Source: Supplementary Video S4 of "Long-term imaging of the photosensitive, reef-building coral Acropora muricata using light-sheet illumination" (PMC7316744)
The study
The authors build a wide light-sheet microscope for small living colonies of the reef-building coral Acropora muricata. They use polyp behaviour, tissue reaction and photobleaching to ask which levels of blue excitation light the coral tolerates.

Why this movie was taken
It is the low white light comparison for movies taken under blue light-sheet excitation. A colony fragment was moved from the main aquarium to a perfused observation chamber at 27 °C shortly before filming, in the daytime. One polyp and the tissue around it are seen in a single greyscale panel by brightfield microscopy (tungsten lamp, listed as 6.2 mW/cm2). There is no dye and no fluorescence channel; grey levels show only transmitted or scattered white light. A polyp sits in a cup-shaped skeletal cover, the corallite, and carries tentacles. The printed clock runs from 0.0 to 3.0 h over 67 frames, roughly 2.7 min apart if evenly spaced. Scale bar 200 µm.

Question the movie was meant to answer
What does the polyp do over three hours in low white light, and at what pace does any change in its shape or extent take place?

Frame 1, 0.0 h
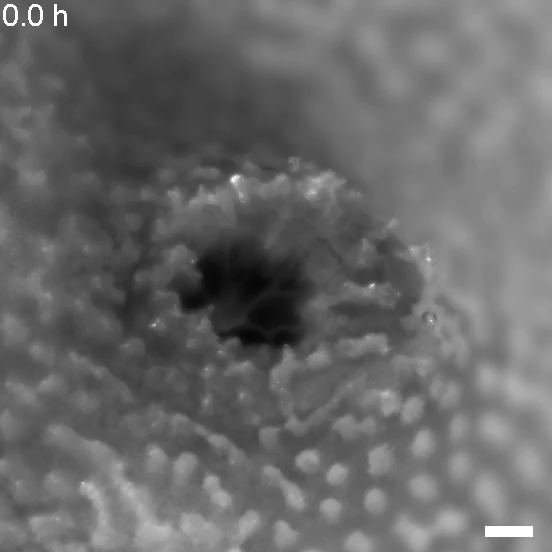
The polyp begins withdrawn into its corallite: no tentacles extend over the rim, and its dark, folded tissue is packed about half a millimetre across in the depth of the cup. Several dark, rounded lobes separated by paler lines lie there, probably contracted tentacles around the oral disc, darkened by crowding and perhaps by algal pigment. Ridges running inward from the wall are probably septa under thin tissue, and the bumps outside fit skeletal spinules covered by the coenosarc, the living sheet that joins neighbouring polyps.

In corals generally, a polyp works as a hydrostatic skeleton. Longitudinal retractor muscles in the mesenteries [PMC5253434] pull the oral disc and tentacles down within seconds, expelling water from the gut cavity. Re-extension is usually slower, because the muscles must relax while cilia refill the cavity. Retraction protects soft tissue, while extension exposes tentacles for prey capture and increases the surface for gas exchange. Gastrodermal cells also house photosynthetic algae, which brightfield cannot resolve here.

The recent transfer into the chamber is a likely cause of this retraction, although many corals also stay contracted by day, and one frame cannot separate the two. The movie asks whether, and how fast, the polyp re-expands under low white light, giving a baseline for behaviour under blue excitation. The rigid corallite provides a reference for soft-tissue movement, but only where bare skeleton, rather than the tissue over it, is what is seen.

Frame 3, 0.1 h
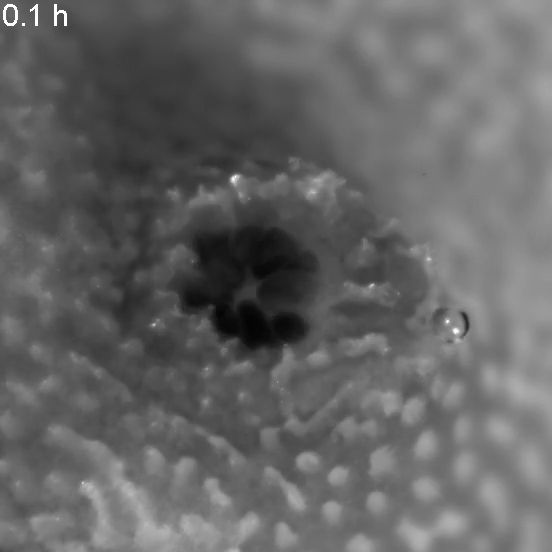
The polyp has started to re-inflate within about five minutes. The folds deep in the cup have organised first into a radial pattern and then into plump, overlapping lobes around a small pale centre, and the dark tissue covers about 30% more area. These lobes are probably short, infolded tentacles with the mouth region between them, although swelling gut compartments seen through a thin oral disc could look similar.

The rim and septa hardly move, so this is the soft polyp unfolding rather than the colony shifting. The bumps of the surrounding coenosarc creep outward by only about 5–10 µm, too little yet to read as swelling. Relaxing retractor muscles and cilia-driven refilling would fit this pace, but neither is visible. No tentacle clearly extends beyond the rim yet.

A gas bubble beside the rim has more than doubled in diameter, to about 150 µm. Algal photosynthesis could supply oxygen, but gas leaving the chamber water could also explain it.

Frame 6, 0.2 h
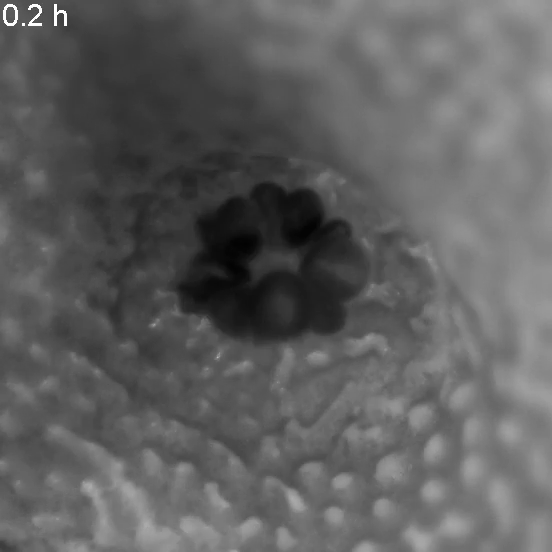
The polyp keeps inflating and now opens as a crown: the lobes have plumped, moved outward and left a wider pale centre, probably the oral disc around the mouth. The crown is roughly a third wider than at the last note. One lobe now faces us as a rounded dome with a paler middle, as expected of a short, hollow tentacle seen nearly end-on, which strengthens the tentacle reading. Fluid pressed from the gut cavity into relaxing tentacles would explain this, but the flow itself is unseen. Most of the gain comes in the last five minutes; one repeated image there means that its finer timing, including any pause, cannot be judged.

The surrounding tissue joins in. Sharp glints on the skeletal tips fade, the surface looks smoother, and coenosarc bumps on opposite flanks shift away from the polyp, by about 15 µm on one side and 35 µm on the other, while tissue far from the polyp moves only a few micrometres. The coenosarc is probably swelling over the skeleton; in other corals its canals connect with the polyps' gut cavities [PMC8466926], so both could fill together. The bubble has gone, whether by detaching or dissolving; the cause is unclear.

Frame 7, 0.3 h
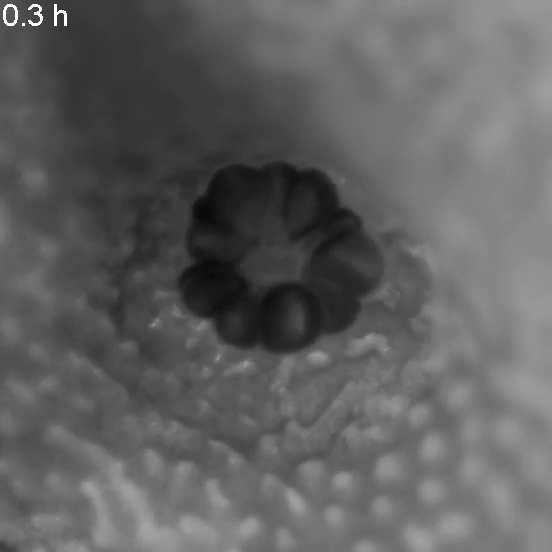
The polyp keeps inflating, now mainly by unfolding and rounding out its tentacles. The crown gains about a fifth across one axis but only about 7% across the other, so the side that lagged is catching up. The dark, crumpled tissue there has opened into separate rounded lobes, and the gaps between neighbours have closed. About ten or eleven lobes can be counted, close to the twelve tentacles typical of *Acropora* polyps, which supports the tentacle reading.

Several lobes have turned paler, with streaks running toward the oral disc. Their walls are probably stretching as fluid fills them, spreading algae and pigment over more area, though less overlap between folds would also lighten them. The central disc widens slightly, but no mouth slit can be made out.

The crown now covers bright skeletal points beside it, so it is spreading over the corallite wall and perhaps rising. The coenosarc blurs all at once while the front of the crown sharpens, so the focus has probably been raised to the emerging polyp. The fading of the thin outline outside the rim therefore says nothing about swelling, and the coenosarc bumps largely keep the outward shift they had gained.

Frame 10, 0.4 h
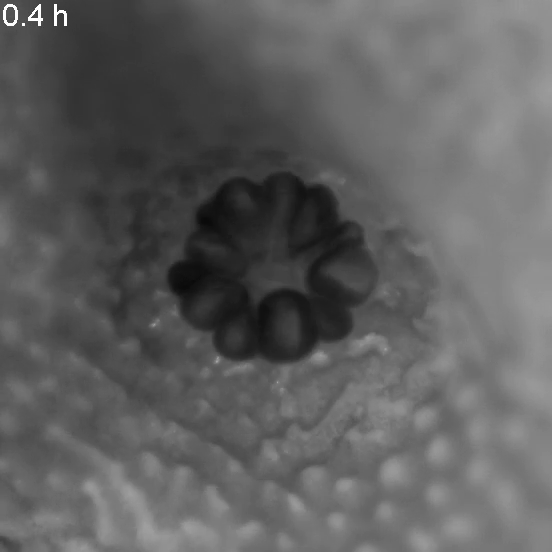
The polyp has largely paused its overall spread and is now shaping its tentacles. The crown's span rises by about 4% and falls back again, but the notches between lobes deepen. One dark, merged lobe has divided into a very dark lobe and a paler, rounder neighbour, and a broad pair on the opposite side has also separated. I now count about twelve lobes, the number typical of *Acropora* polyps, so the earlier ten or eleven probably missed folded or overlapping tentacles. Each tentacle is probably rounding up as fluid reaches its own hollow core.

The crown also shifts across the cup: one edge moves outward first, then the opposite edge draws back in the last step, uncovering bright skeletal points. Each edge moves about 40 µm, against some 10 µm for marks beside the crown, so this is mainly the soft polyp leaning, perhaps through uneven relaxation and contraction of its muscles.

Coenosarc bumps on one flank move about 20 µm further outward with no matching change of focus, which supports continued tissue swelling there. The opposite flank hardly changes.

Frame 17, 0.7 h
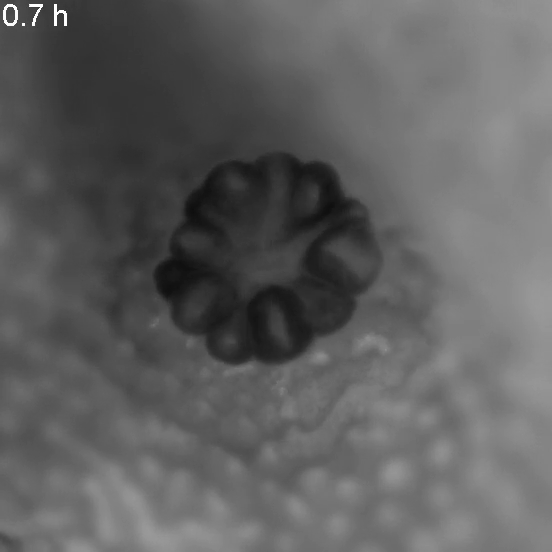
The polyp first contracts slightly, then re-inflates past its earlier size, so its expansion is pulsed rather than steady. Over the first five to eight minutes the crown narrows by roughly 5–8% across one axis, and the tentacles crowd the oral disc. Within about five minutes it then swells by some 10–15% and holds near that size, ending about a tenth wider than at the last note. Muscle tone probably tightens briefly, then relaxes as the gut cavity refills.

The growth is lopsided: the crown spreads mainly over the far rim, while the opposite edge stays beside skeletal points that have hardly moved. The oral disc widens, and several tentacles show paler centres, consistent with stretched walls around a fluid-filled core. One foreground tentacle narrows, fattens and narrows again, suggesting that tentacles also adjust individually.

The coenosarc looks smoother because the whole field softens abruptly at about 0.5 h, a probable focus change. Its bumps nevertheless drift outward by another 10–15 µm on both flanks, so slight swelling seems to continue through the polyp's contraction.

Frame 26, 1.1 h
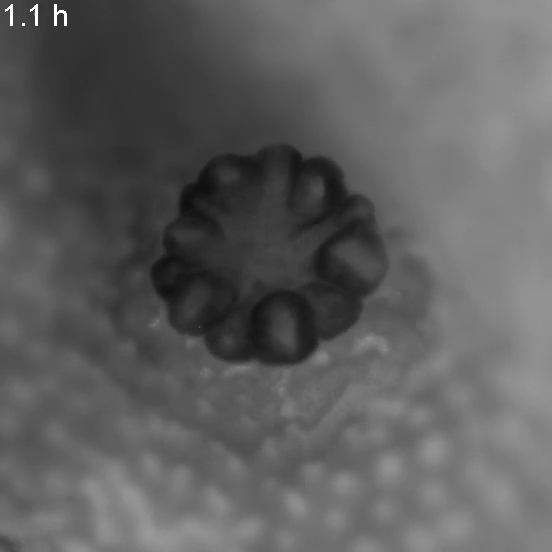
The polyp contracts briefly and then approaches a plateau. Soon after the last note, at about 0.8 h, the crown shrinks by some 6% each way within one frame interval, tentacles crowding a smaller oral disc, and it regains its size in the next. Over the whole 24 minutes it then gains only about 4% in each direction, far slower than the first inflation. The oral disc opens more clearly than the outer edge spreads, as tentacle bases on several sides move apart. Near-complete refilling of the gut cavity, with continued relaxation of the disc muscles, would fit this, but a change in the crown's tilt could contribute.

Around 1.0 h only the tentacles on the far side draw inward, flattening that edge by roughly 5% of the crown's span, then spread past their earlier position within about five minutes. The near side hardly moves, so this is probably a local contraction rather than whole-polyp withdrawal.

The tentacles remain short and blunt, so the polyp is only partly extended. The coenosarc bumps drift back toward the polyp by some 10–25 µm while skeletal points beside it stay in place. The sheet is probably deflating slightly, and fluid passing from it to the polyp is one possible, untested reason.

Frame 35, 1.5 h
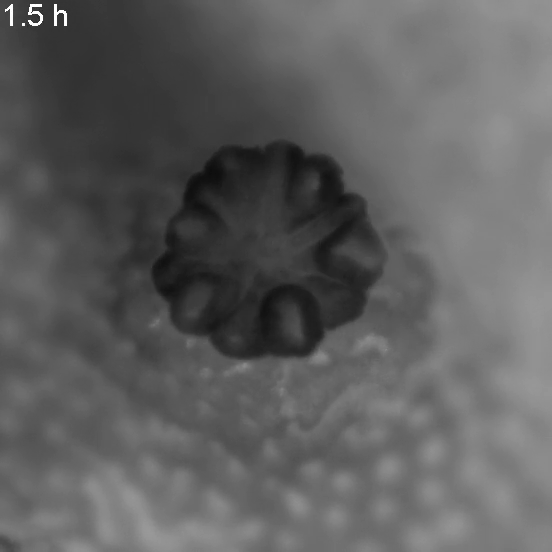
The polyp has reached a plateau in overall size but stays muscularly active. Its crown ends within about 2% of its earlier span, after narrowing by roughly 5% around 1.3-1.4 h and rebounding by about a tenth within one frame interval, some three minutes, before easing back. The large tentacle on one flank accounts for most of this: it becomes short and dark, then bulges out again, paler. Local longitudinal muscle probably shortens it and then relaxes, letting gut-cavity fluid refill it. The other tentacles move less, so this is not whole-polyp withdrawal.

The crown also leans slightly, its near edge drawing back while the far edge advances, with bright skeletal points nearby fixed. Pale radial lines now converge more clearly on the oral disc's centre. They probably mark mesentery attachments around a closed mouth, though grooves between tentacle bases could look similar. A coenosarc fold below the rim looks more curved, but focus could explain that.

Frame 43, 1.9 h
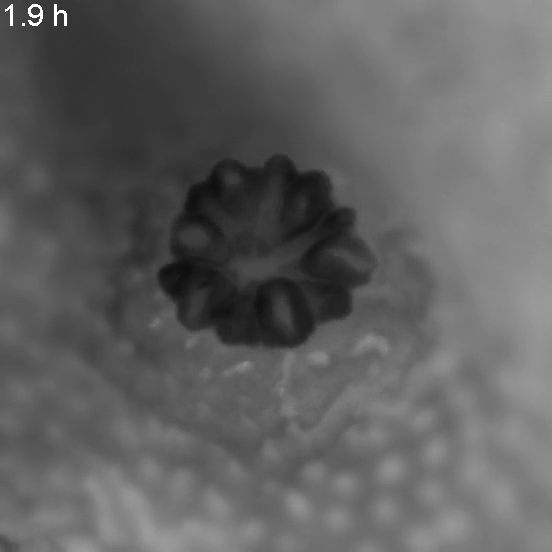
The polyp holds its plateau for about 20 minutes, broken by a dip of some 5% at 1.6 h that recovers in the next frame interval, and then contracts as a whole within a single interval of about three minutes. Its crown loses some 11% of its span across and 12% from near to far edge, the largest setback since inflation began. Unlike the local twitches, this involves tentacles all around: they draw inward, darken and separate by deeper notches. The near edge uncovers skeletal points that stay fixed. The foreground tentacle narrows just beforehand, though it has done so before without a general contraction.

The oral disc shrinks and its smooth radial pattern buckles around a pale central band, probably folded disc or the mouth region. Mesentery retractors and disc muscles probably contracted together, coordinated by the nerve net and perhaps expelling some gut-cavity fluid, but none of this is visible. The tentacles remain exposed, so withdrawal is partial. With no known change in lighting, the contraction may be spontaneous or a response to something unseen.

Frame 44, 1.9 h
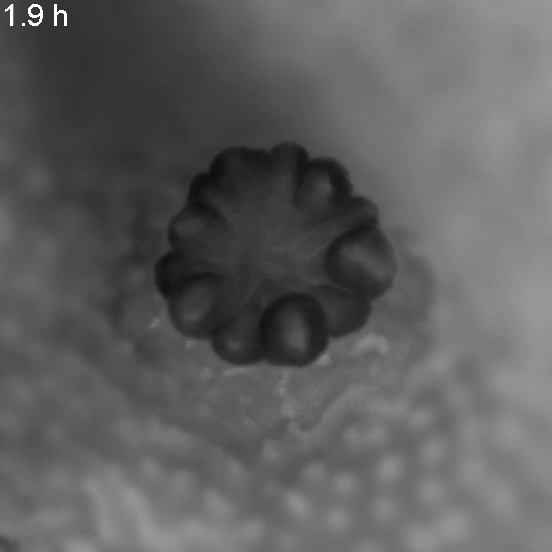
The polyp reverses its whole-body contraction almost at once, re-inflating within about three minutes, probably a single frame interval. Its crown widens by roughly 11% across and 16% from near to far edge, ending slightly beyond its size before the contraction. Tentacles all around plump up, the notches between them become shallower, and the near edge again covers fixed skeletal points.

The oral disc spreads and flattens, and its radial lines reappear. The pale central band disappears, so it was probably a temporary fold of the disc or mouth region. A closed mouth probably lies where the lines converge, but no slit is clear.

So fast a recovery suggests that the retractor and disc muscles simply relaxed and that much of the fluid had stayed in the polyp or nearby canals. This weakens my earlier suggestion that water was expelled, though rapid water uptake through the mouth remains possible. The coenosarc shows no matching change. A brief contract-and-refill pulse therefore fits better than the start of withdrawal.

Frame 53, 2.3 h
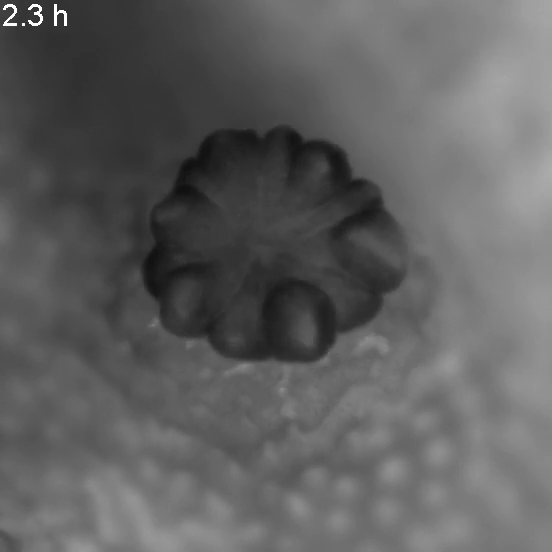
The polyp holds fairly steady for most of this interval, then swells quickly to its largest size so far. For about 20 minutes its crown varies by only a few percent, except for a dip of about 5% at 2.1 h that reverses within one frame interval. Around 2.2 h one or two far-side tentacles crumple inward, notching the edge while the rest of the crown keeps its shape. They fill out again in the next interval, and the crown swells most in the one after that, ending roughly 10% wider and 5% longer from near to far edge than at the last note.

The far edge and both flanks advance, but the near edge does not, and fixed skeletal points show that the polyp itself has moved. The oral disc broadens and the foreground tentacle fattens, so fluid pressure has probably spread through relaxing tissue; water uptake and transfer from connected canals cannot be separated. Coenosarc bumps have also drifted outward by 10–20 µm since 1.9 h, which argues against the polyp simply draining the sheet. The earlier plateau was therefore temporary. A local contraction came just before this expansion, but the 2.1 h dip only returned the crown to its former size, so a causal link is unproven.

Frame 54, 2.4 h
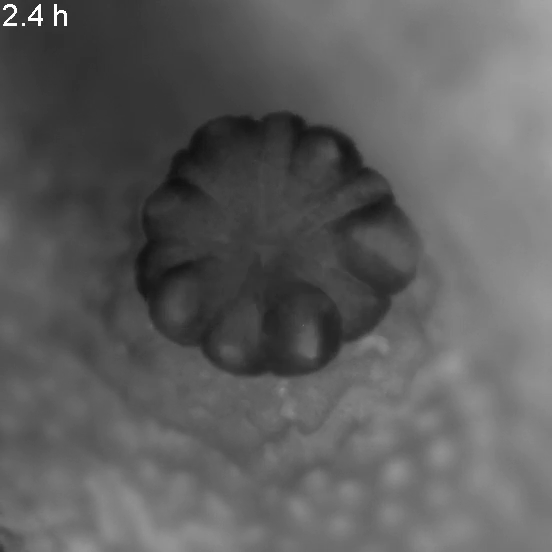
The polyp takes a second quick step of inflation, reaching a new maximum, and this time the whole body expands. Within one frame interval, about three minutes, the crown gains about 8% in width and 12% from near to far edge. The near edge, which held back in the last swelling, now moves outward by some 55 µm and covers skeletal points it had left exposed.

The coenosarc expands in the same step: bumps on opposite flanks jump about 15 µm away from the polyp, as do tissue-covered points beside the crown, while tissue far off moves only a few micrometres. The sheet and the polyp therefore probably share a rise in fluid pressure or volume through connected canals, although the crown pushing on its surroundings could contribute.

The foreground tentacle and its neighbour become fatter and rounder, and the oral disc spreads with its radial lines intact. Such even growth suggests that muscle tone fell throughout the gut cavity and tentacle cores, perhaps with more water taken in. Neither frame shows a contraction just before this step, so expansion may not need one, although a brief one could have been missed.

A dark wedge has sharpened beside the disc's centre; it could be part of the mouth, but a groove between tentacle bases is equally possible. The tentacles remain short and blunt.

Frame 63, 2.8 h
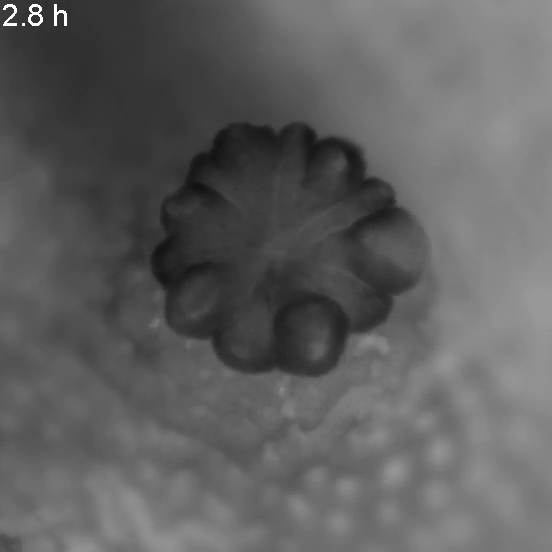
The polyp does not hold its new maximum but goes through a slower contract-and-refill cycle. Its crown narrows by about 10% between 2.4 and 2.5 h, regains nearly all of that by 2.7 h, then eases back to end some 3-4% smaller each way. The refill takes roughly eight minutes, against about three after the 1.9 h contraction, so the pace of relaxation varies.

The polyp also changes shape. Tentacles on one flank draw inward, uncovering fixed skeletal points, while the large tentacle opposite bulges beyond its earlier reach, rounder and paler. Local muscle tone probably steers shared fluid toward the looser side, though leaning could contribute.

A narrow pale streak comes and goes where the disc's radial lines converge, even when the crown is nearly fully re-expanded. It is probably a lip of the mouth, so the pale band at 1.9 h may have been more than a contraction fold. No opening is clear, leaving water exchange unproven.

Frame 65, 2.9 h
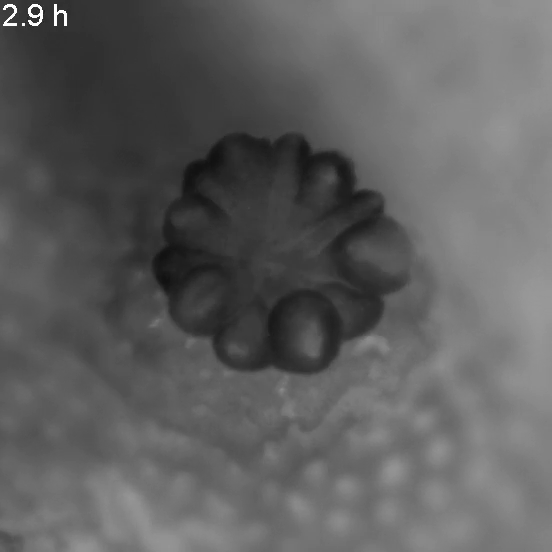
The polyp holds still for about three minutes, then contracts by roughly 6% across and 5% from near to far edge in about one frame interval. This ends slightly beyond the easing of the last note, but short of the 1.9 h contraction. The far edge and the large-tentacle flank draw in most, while the opposite flank and near edge move little against fixed skeletal points.

The oral disc gives up most of the area. Tentacle bases crowd toward its centre, yet the foreground and large flank tentacles keep nearly their full size. A near-edge tentacle that merged smoothly into the disc becomes a separate knob with a defined base. Muscles of the disc and mesenteries probably tightened more than those of the tentacles, leaving fluid trapped in, or pushed into, the tentacle cores.

The dark wedge beside the disc's centre largely fades as the bases shift, so a groove is somewhat likelier than an open mouth, although a closing mouth could do the same.

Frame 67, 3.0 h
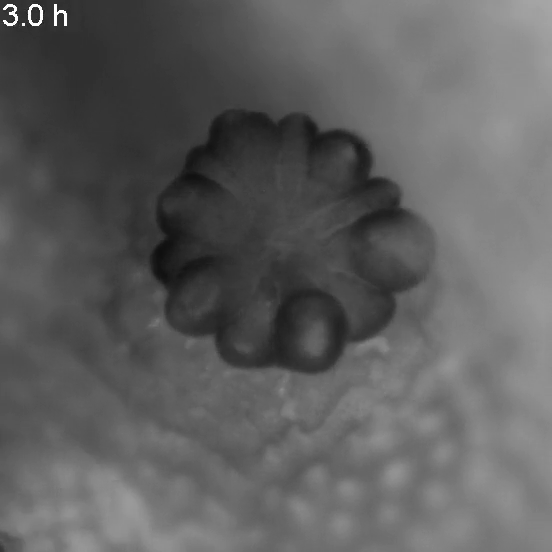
The polyp reverses its latest contraction and ends the movie re-inflated. Over two steps within about five minutes, its crown gains roughly 9% across and 10% from near to far edge, which returns it close to its 2.4 h maximum. The far edge and large-tentacle flank, which drew in most, now advance most, while the near edge stays nearly fixed.

The oral disc spreads, tentacle bases move apart, and the near-edge knob blends back into the disc. The foreground tentacle does not fatten, so the recovery probably comes mainly from disc and mesentery muscles relaxing around shared fluid. Coenosarc bumps around the polyp shift outward again by some 10–20 µm, so the sheet probably swells with the polyp once more. Any net water uptake remains unseen.

The dark wedge returns beside the pale streak, so its earlier fading no longer favours a groove over the mouth.

Over three hours, then, the polyp expanded quickly at first, then through plateaus and brief pulses. Once out it never withdrew fully, and its tentacles stayed short. This provides a behavioural baseline, although recovery from transfer and an effect of low light cannot be separated.

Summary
The polyp works as a fluid-filled skeleton. Muscle tone in the mesenteries and disc, set against gut-cavity fluid, probably determines its shape, although muscle and flow were not visible. At 0.0 h it was withdrawn inside its corallite. It began to re-inflate within about five minutes, and by 0.4 h it showed about twelve rounded tentacles in a crown roughly 0.9 mm wide. Growth then slowed and became pulsed, with a dip and rebound before 0.7 h, a brief contraction at 0.8 h and a plateau through 1.9 h (about 1.0 mm wide at 1.5 h).

At 1.9 h the whole crown contracted by about 12% and recovered, each within about three minutes. Two quick swellings between 2.2 and 2.4 h brought it to its maximum of about 1.2 mm, followed by further contract-and-refill cycles. It ended at 3.0 h close to that maximum. Tentacles also adjusted individually and remained short and blunt. The surrounding coenosarc shifted outward during emergence and again with the 2.4 h swelling, so the response was not confined to the polyp.

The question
The movie answers clearly what this polyp did. It emerged mostly within 0.0–0.4 h, then widened by nearly 40% between 0.4 and 2.4 h, in bursts separated by plateaus, and stayed within about a tenth of its maximum to 3.0 h. Reversible contractions of about 4–12% occurred within one or a few frame intervals, notably at 0.5, 0.8, 1.6, 1.9, 2.1, 2.5 and 2.9 h. The 0.0, 0.4, 1.5, 2.4 and 3.0 h frames show the trend.

Pace is only partly answered, because pulses shorter than about three minutes could be missed, one image near 0.2 h is a repeat, and tilt affects measured width. Cause is not answered: one polyp, without a dark or unmoved control, cannot separate low light from recovery after transfer. Two polyps in the companion blue-light movies also emerged over three hours, and one contracted wholly at 2.5 h and re-extended within about ten minutes. Neither emergence nor pulsing is therefore peculiar to low white light, which makes recovery from handling a plausible common cause.

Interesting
1. Brief contractions usually returned the crown to about its earlier size (0.8, 1.6, 1.9 and 2.1 h). Only the dip near 0.5 h and a local crumpling at 2.2 h came before clear gains, and the step at 2.4 h had no visible contraction before it. The pulses could mix gut fluid or reset muscle tone. I am confident in the pulses, but see little evidence that they drive expansion. Faster imaging of many polyps, with tracer particles in the gut and a neuromuscular blocker, would test it.

2. One flank tentacle became the largest, reaching about 0.3 mm across by 3.0 h, and repeatedly shortened and bulged while others moved less. It could be a directive tentacle, set apart by its place on the polyp's axis of symmetry, or simply the one best seen. Confidence in its identity is low. Mapping mesenteries and measuring tentacles in three dimensions would help.

3. The coenosarc probably swelled and shrank on its own slower schedule. By 0.5 h its bumps had moved about 70 µm away from the polyp on one side and 30–40 µm on the other, while distant tissue moved about 10 µm. The more mobile side drew back by about 25–30 µm by 1.5 h, and both sides moved out again by 2.4 h, with a jump of about 15 µm in the same three minutes as the polyp's final swelling. The rapid 1.9 h contraction had no clear counterpart. Two changes of focus near 0.3 and 0.5 h blurred the tissue but did not produce these shifts. Confidence in the movement is fairly high; that it reflects fluid shared through canals is a guess. Optical coherence tomography of tissue thickness, with dye in the canals, could decide.

